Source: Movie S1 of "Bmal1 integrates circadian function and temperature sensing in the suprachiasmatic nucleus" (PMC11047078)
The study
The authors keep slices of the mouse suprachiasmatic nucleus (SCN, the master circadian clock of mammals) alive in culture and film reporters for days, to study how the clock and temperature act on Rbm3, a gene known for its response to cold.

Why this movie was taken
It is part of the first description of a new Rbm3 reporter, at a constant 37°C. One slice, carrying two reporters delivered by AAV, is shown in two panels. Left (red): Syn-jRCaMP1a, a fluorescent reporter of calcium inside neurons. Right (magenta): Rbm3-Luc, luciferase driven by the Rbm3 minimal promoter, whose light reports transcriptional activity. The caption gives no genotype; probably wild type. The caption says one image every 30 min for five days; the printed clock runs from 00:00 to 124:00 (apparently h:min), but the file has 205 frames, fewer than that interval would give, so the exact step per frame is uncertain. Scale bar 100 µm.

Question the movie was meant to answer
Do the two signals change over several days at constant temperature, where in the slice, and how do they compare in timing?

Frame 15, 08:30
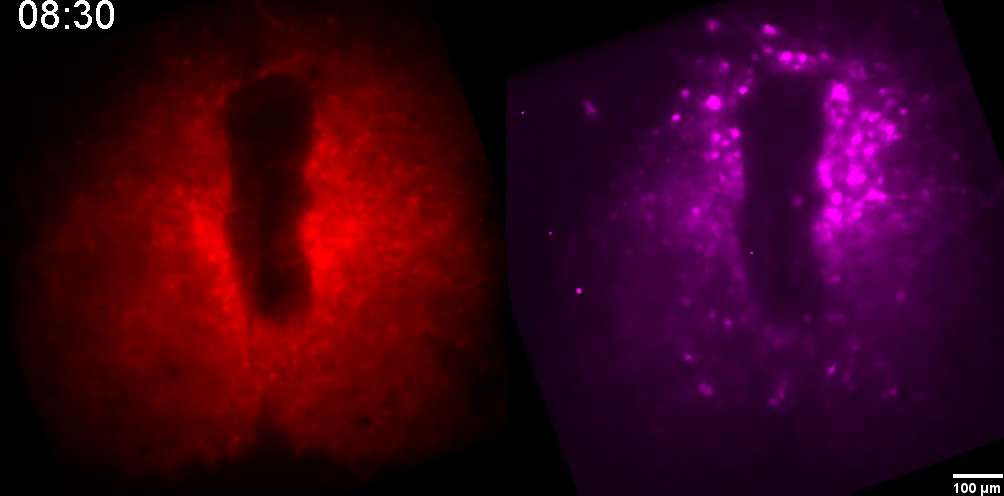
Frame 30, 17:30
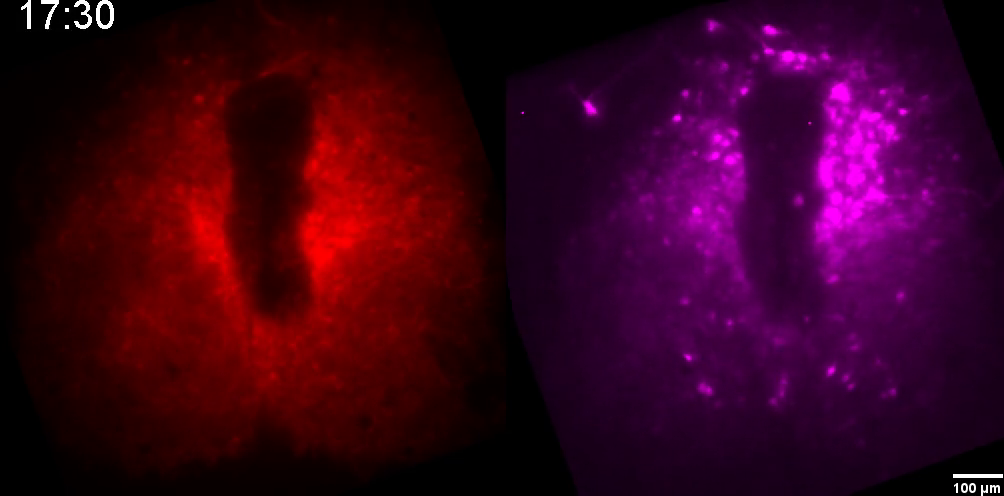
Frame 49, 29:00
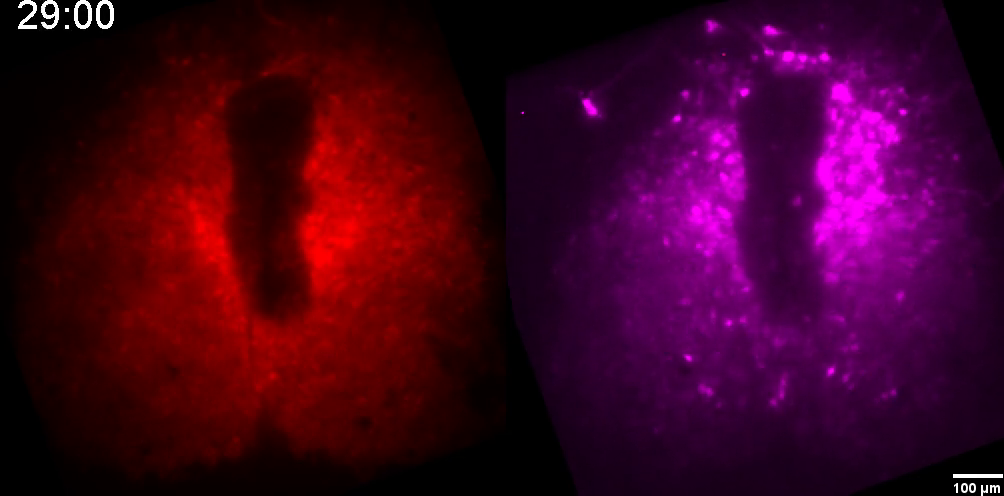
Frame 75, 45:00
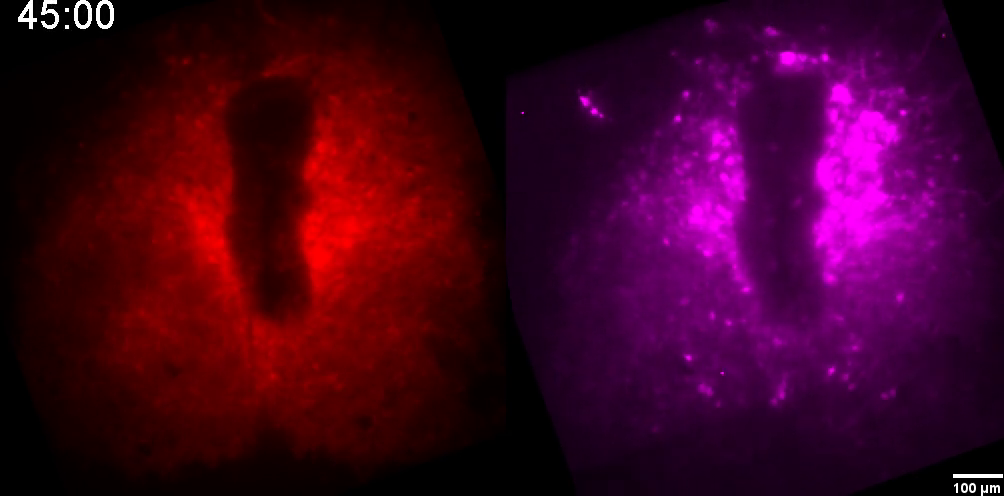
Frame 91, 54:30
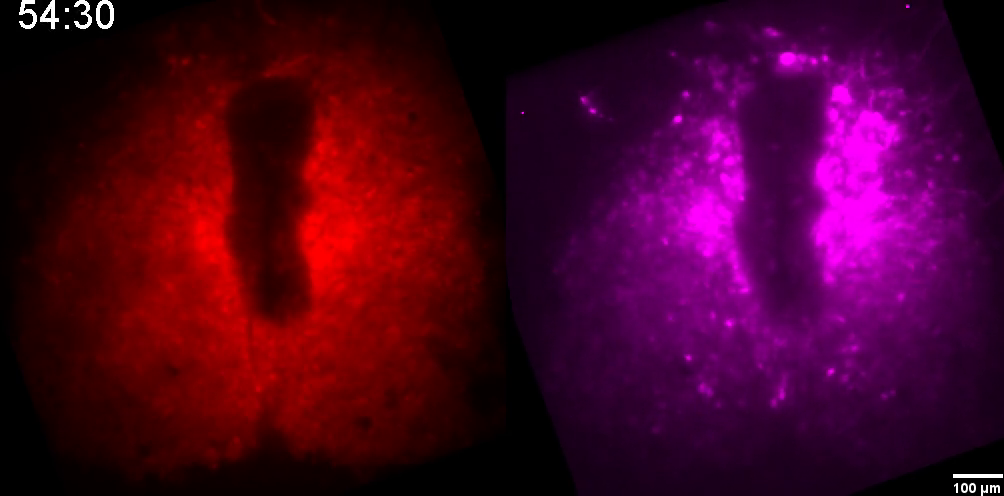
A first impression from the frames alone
Two calcium phase groups in one slice, with a medial group that seems to run at a shorter period. Seen in frames: jRCaMP1a beside the mid-ventricle is high when ventral jRCaMP1a is low (96:00, 124:00), while ventral signal is broadly high near 59:30, 84:00-88:00 and 109:00. My notes put medial crests near 26-27, 50, 74 and 97 h and ventral peaks near 34.5, 60, 86 and 111 h, so about 23.5 h against 25.5 h. Established: SCN slices usually show a fixed-order phase wave, and short-period medial or divergent dorsal groups have been reported. Inference: the medial group is a weakly coupled oscillator that has partly escaped the network, or it belongs to neighbouring periventricular or subparaventricular tissue. The bilateral pattern argues against local damage or uneven AAV. Partial saturation and a rising baseline make the period difference less certain than the opposite phases.

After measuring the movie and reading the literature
Calcium above the brain clock keeps different time
In two of three cultured slices of the mouse brain clock, small patches on both sides at the upper edge of the clock nucleus had a daily calcium rhythm roughly opposite to the clock's, and in these short recordings its timing slid by one to two hours a day relative to the clock.

Limits first. Nothing here identifies the tissue, separates single cells or measures coupling. Of the two Movie S1 patches tested for light leaking from the SCN, the right kept its short period and the left did not; the S2 patches were not tested. A check for cell-sized spots had a wrong-signed drift correction and is withdrawn.

What is seen: the first reader reported two calcium phase groups in one slice, and they are there, in a slightly different place. The two SCN lobes form one coherent rhythm at 25.3-25.4 h on the printed clock. At their dorsal edge, on each side of the ventricle, lies a patch about 150-180 µm tall whose calcium is high when SCN calcium is low. The brightest strip beside the mid-ventricle is not that patch: on the left it follows the SCN, on the right it is clipped. Nearby tissue and the ventricle hardly swing and do not invert; the difference pattern repeats over three cycles, correlation 0.96-0.97.

The relation is not fixed. The patch crest trails the preceding SCN crest by about 18 h at first and 10 h at the end on both sides, so the exact opposition near 96 h is a passing state. Fits give about 23.2 h in the patches; simulated common-period data did not go below 24.35 h. However, the left lag flattens late and half-record periods lengthen.

In S2, a neuro-Bmal1red slice at 37°C, both lateral patches recur with a smaller gap (about 23 against 23.8-23.9 h), overlapping spread on the left and no gap at the midline. S3 shows one phase but little tissue above the SCN. So opposite phase holds in 2 of 3 slices, 4 of 4 lateral patches; the period gap is secure in one patch.

The best reading, an inference, is a night-phased population in the subparaventricular zone or the extreme dorsomedial rim of the SCN, loosely tied to the clock. Slow resettling after slicing or medium change explains the slide at least as well as a lasting separate period.

The source paper's Fig. 1, Fig. 5 and Fig. S7 analyse or show the SCN itself and no such group; Figs 2-4 and the S1-S6 images were not viewed. The nearest paper opened, PMC5562299, already reports a dorsomedial calcium group nearly antiphase to PER2, stable over days. Night-phased SPZ firing (PMC7528611) and fast medial regions (PMC9578605) are known. What remains possibly new is the sliding, in two slices.

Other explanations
1. Transient re-settling after slicing, mounting or medium change, ending in a stable night phase. For: left lag flattens; half-record periods lengthen; S1 and S2 drift the same way, towards similar lags. Against: right S1 crests still move about 2 h per cycle to the end. About 50% given real drift; lasting independent short period about 30%; other about 20%.
2. Passive inversion by inhibitory SCN output. For: night or early-day firing in such cells (PMC7528611). Against: a driven rhythm should keep a constant lag. About 20%, higher if the drift is overstated.
3. Short-period dorsomedial region inside the SCN (work cited in PMC9578605). For: position, shorter period. Against: at or above the amplitude edge, abrupt phase jump. About 35%.
4. Artefact. Scaling, saturation and daily motion do not explain the opposite phase; about 5%. Leak plus trend making or enlarging the drift: about 30%, mainly left S1 and S2.
5. Wrong time axis: scales both periods alike; the S1 ratio 0.92 is unaffected.

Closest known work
Nearest: PMC5562299 (Noguchi 2017; opened, checks, figures not seen): in some slices a small dorsomedial group has calcium nearly antiphase to PER2. Same: place, signal, unusual phase. Differs: described as inside dorsal SCN and stable over 3-7 days. Left as new: only the day-by-day sliding against the SCN.
PMC7528611 (Harding 2020; opened): SPZ/PVN cells inhibited by SCN fire at night or early day ex vivo, and some cells' phase follows time since slicing. Differs: firing, acute adult slices.
PMC9578605 (2022; opened): short-period medial and long-period regions in rat SCN by Per2 reporter. Differs: clock gene, inside SCN.
PMC2745382 (Guilding 2009; opened): hypothalamic cells drifting apart in PER2::LUC; no SPZ passage found.
PMC5290527, PMC11217450 (opened): regional SCN calcium phase; no antiphase group in passages read.
PMC3084722 (opened): extra-SCN PER2 rhythms, no SPZ hit.
A PNAS 2018 SCN-SPZ-PVN calcium study is recalled from memory only; a check did not return it. It could contain this result.

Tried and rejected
Frame-wise gain (control tissue does not invert). Saturation (clipped bins excluded). Daily motion (not seen). Common-period null (does not reach 23.2 h, but settings were mine). SCN-leak regression: right 22.9 h, left fails at 27.65 h. High-pass cell test: withdrawn, wrong-signed drift correction. Rbm3-Luc in the same patches: partly saturated, R2 0.60-0.64, 24.3-25.1 h v 26.5 h in SCN, not used. S2 midline patch: 24.0 h, no shorter period. S2 after return to 37°C: too noisy.

